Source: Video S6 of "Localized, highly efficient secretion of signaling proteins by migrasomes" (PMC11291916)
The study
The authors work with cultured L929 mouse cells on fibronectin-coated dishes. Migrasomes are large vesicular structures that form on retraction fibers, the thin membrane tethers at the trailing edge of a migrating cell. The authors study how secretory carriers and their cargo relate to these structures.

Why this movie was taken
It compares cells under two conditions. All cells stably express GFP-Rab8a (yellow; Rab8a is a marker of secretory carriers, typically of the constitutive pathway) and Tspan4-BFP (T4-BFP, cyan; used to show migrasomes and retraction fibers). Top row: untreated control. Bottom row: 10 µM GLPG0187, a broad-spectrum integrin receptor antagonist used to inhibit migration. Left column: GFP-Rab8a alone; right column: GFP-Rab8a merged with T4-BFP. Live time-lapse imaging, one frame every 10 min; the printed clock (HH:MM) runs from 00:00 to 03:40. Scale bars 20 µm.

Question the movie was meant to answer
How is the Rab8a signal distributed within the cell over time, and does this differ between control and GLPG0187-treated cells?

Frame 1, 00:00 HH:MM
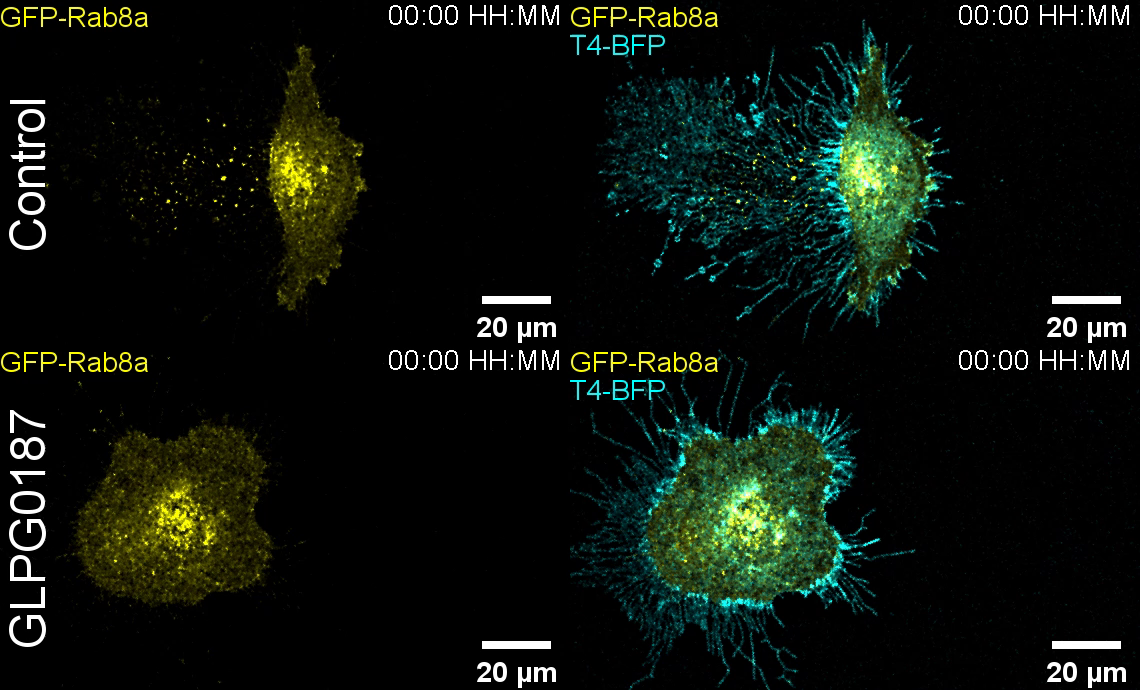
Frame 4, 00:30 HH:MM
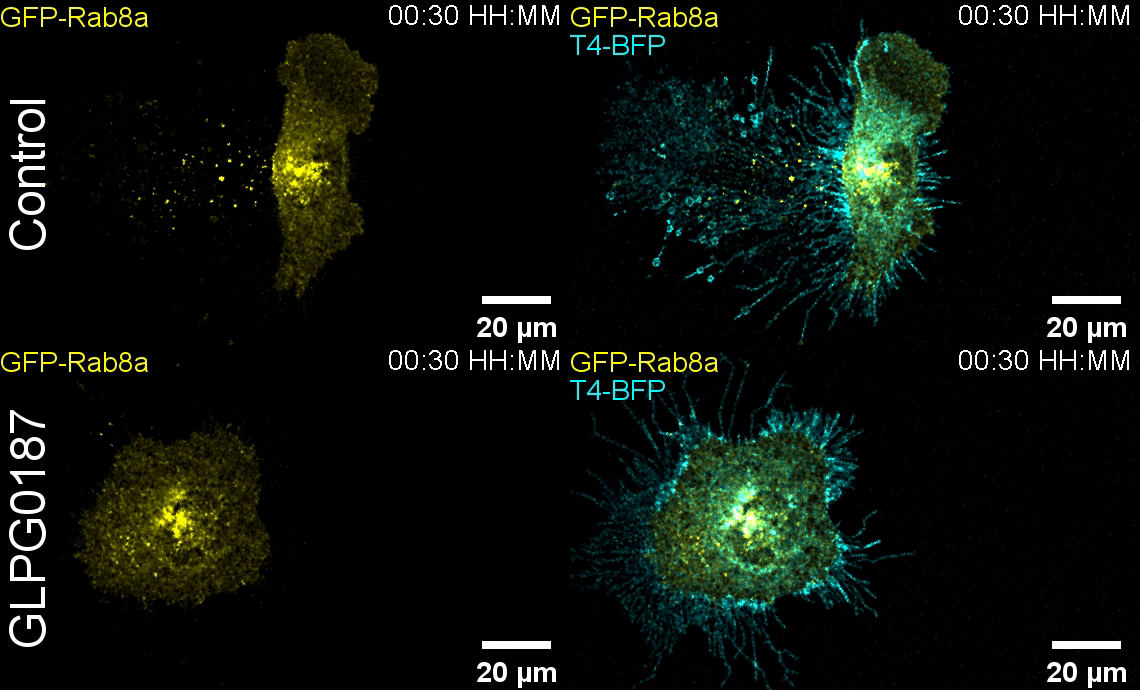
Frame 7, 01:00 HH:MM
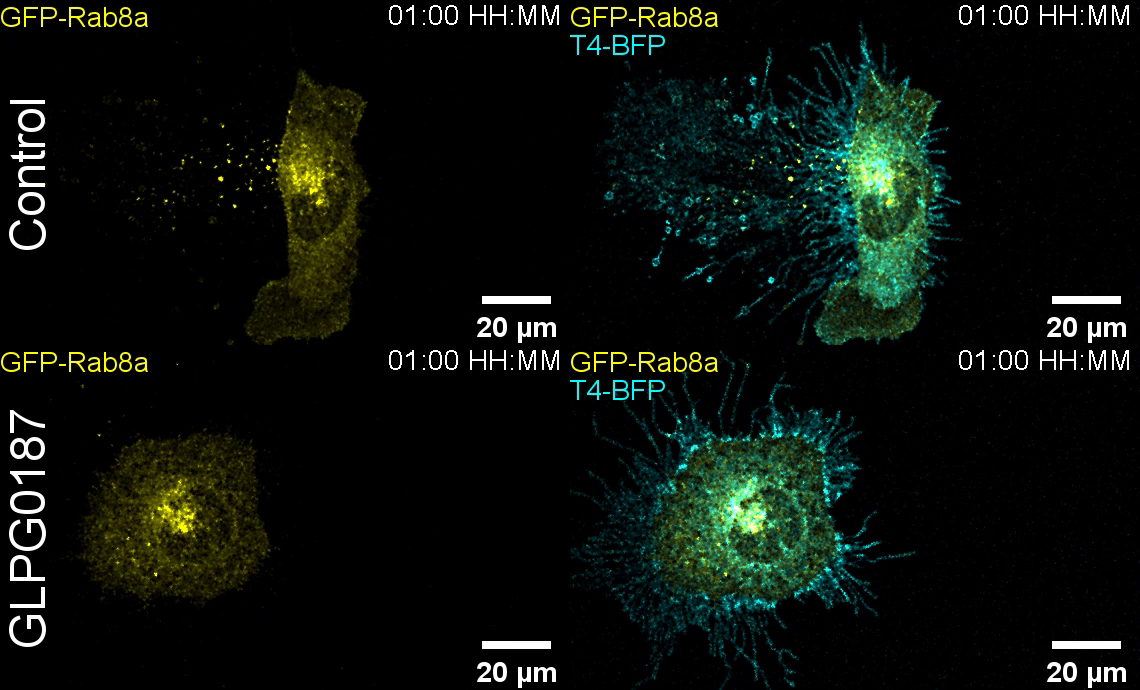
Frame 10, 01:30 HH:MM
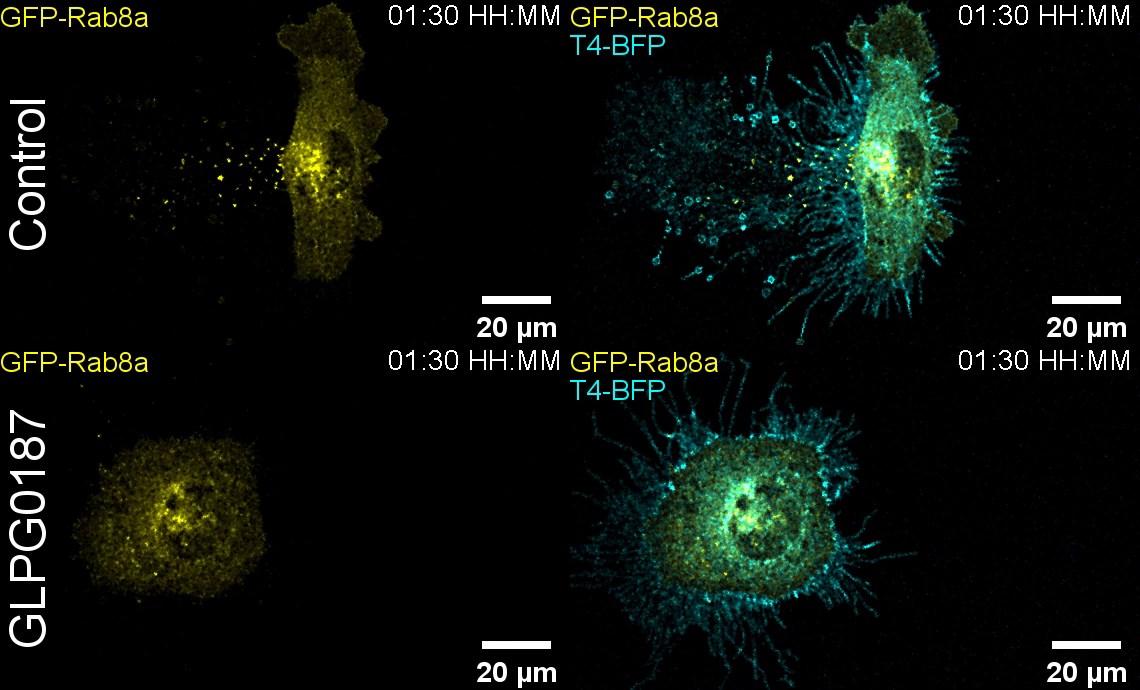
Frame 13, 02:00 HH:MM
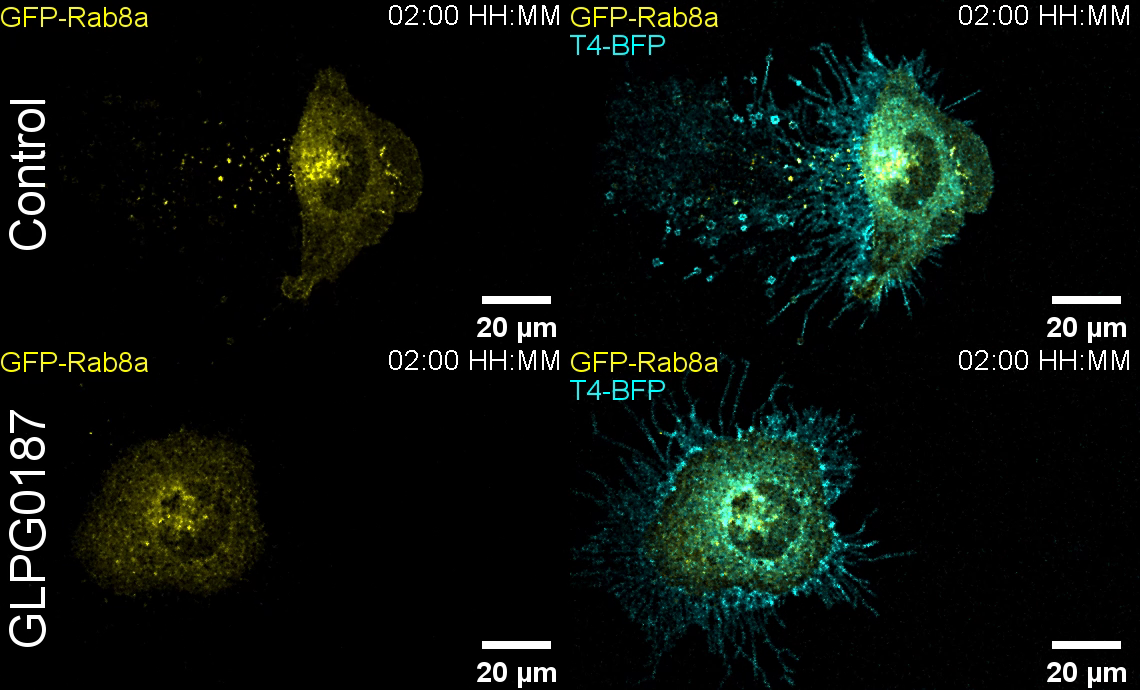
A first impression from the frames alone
Rab8a is left behind only in a narrow lane in line with the perinuclear cluster; fibers bared elsewhere by the same cell lack it. Seen: trailing Rab8a puncta lie in a narrow band directly behind the main cluster, although the T4 fiber field is several times wider. The same untreated cell repeatedly withdraws lamellae at its ends and front and leaves T4-bright fibers there (01:10, 01:50, 03:00, 03:30-03:40), with almost no Rab8a puncta on them. This is a within-cell control: retraction plus fiber formation is not enough to deposit Rab8a even with working integrins. Inference: release needs a local supply of carriers, such as tracks from the Golgi or recycling region or docking sites at the rear cortex, and the lane may record the past path of that region.

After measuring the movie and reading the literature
Bright Rab8a packets left mostly at mid-rear
As this one cell crawls it bares thin membrane fibers on several sides, but bright packets of the secretory-carrier marker Rab8a are left mostly on fibers at the middle of its rear (29 of 35 new bright packets), next to its internal store of carriers; why is untested.

Two limits first. This is one Rab8a cell, and the decisive test, displacing the Golgi or carrier cluster, cannot be run on the movies. The one available test of the Golgi-lane idea was negative: new deposits do not follow the cluster's wander (rho about 0, 35 deposits), although the cluster moved only about 5 um.

What is seen: as the untreated cell in Video S6 crawls, lamellae at its ends and front extend and withdraw, baring T4-positive fibers on several sides. Bright Rab8a packets are left mostly at mid-rear: 29 of 35 new bright sites lie within 8 um of the cluster's level, 6 do not. On fibers bared within three frames, detections per 100 um2 of fiber are 6.7 at the rear, 1.3 oblique, 0.8 at the sides, 0 at the front; with a stricter threshold, 35 on 595 um2 of rear fiber and none on 2394 um2 of side fiber. Of T4-bright blobs outside the lane 1 of 62 holds bright Rab8a, against 11 of 23 inside. Against an absolute reading, with dim puncta counted the rear exceeds the sides only 2.3-fold, the display clips low values, and the oldest trail is not narrower than chance in two of three frames.

The best explanation is local supply: the outer 5 um of the cell holds about twice as much Rab8a at the rear, and outside density correlates with it (0.50). This is correlation only. It fails within the sides and front (0.13), and oblique rims with intermediate Rab8a load no better than poorer ones, which leaves room for a difference in fiber type. It fits the paper: carriers polarize to the rear and gather at fiber bases with Myosin-5a. Cluster, centroid and mid-cell predict deposits almost equally well, so alignment with the perinuclear cluster may be geometry.

Other movies, one control cell each: Myosin-5a in S5 repeats the gradient (5.2 rear, 0.27 side); Rab11a in S7 is suggestive; Myosin-5a in S3 speaks against it, with fibers loaded all round the rear and one side. Figs 1g,j show wide Rab8a trails. A narrow lane is not general.

Fig. 5b shows this cell and its rear cluster. Nearest known is the source paper itself; the review PMC11473597 restates it. I found no comparison of fibers by place of origin (searches 21, 22, 26, 27, 39). What is left as new is the age-matched within-cell count: in this cell, baring a T4-positive fiber does not suffice for bright Rab8a loading. It is a modest extension of a published polarity.

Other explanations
(a) Fiber class, not supply: side and front fibers come from withdrawn lamellae and may lack loading machinery (actin bundles, Myo5a). For: S5 lacks bright Myo5a there; oblique fibers load poorly despite intermediate rim Rab8a. Against: S3 side fibers carry Myo5a. ~20%, not separable here.
(b) Age, fusion or bleaching empties side fibers. For: Fig. 1a plots fewer vesicles in distant migrasomes. Against: contrast holds on fibers bared within 30 min. ~5% as main cause.
(c) Display clipping exaggerates. Dim side signal exists and the contrast is 2.3-fold at threshold 6. Raw data needed; ratio still 5-fold.
(d) Geometry: the lane is mid-rear and the cluster is mid-cell too; not excluded.
(e) Integrins: the GLPG0187 cell has 0.22 bright and 2.33 dim-inclusive puncta per 100 um2 within 15 um (thresholds 25, 6), near the control's side values; does not discriminate.

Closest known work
Nearest, opened in parts: PMC11291916 (source), same cell, rear polarization of Rab8a/Rab11a/Myo5a and loading of fibers from rear clusters. Left as new: a count of cargo on fibers of the same age by place of origin, in one cell. PMC11473597 (JCB 2024 review, opened at keyword passages): restates that vesicles polarize to the rear and enter migrasomes by Myosin-5a; no lateral map in those passages. Abstract openings only, not opened: PMC11081009 (fibers arise at the trailing edge or from retracting protrusions), PMC5358338 (Rab8 turnover at protrusions), PMC10397319 and PMC9950420 (migrasome site formation, not carrier cargo).

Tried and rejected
Lane as record of the cluster's path: no co-variation, low power. First S5 segmentation failed in late faded frames; redone, only a check numbers used. A check crashed. Whole-trail width rejected as main measure (age mixed in), replaced by newly bared ground. 'Lack' in the absolute sense rejected: dim puncta and linear signal on side fibers, 6 of 35 new bright sites off-lane. 'Several times wider' holds near the cell for bright puncta, not in the oldest trail. Some 'newly bared' side fiber may be old fiber re-covered by a lamella. S3 was not counted; S7 has no null test.

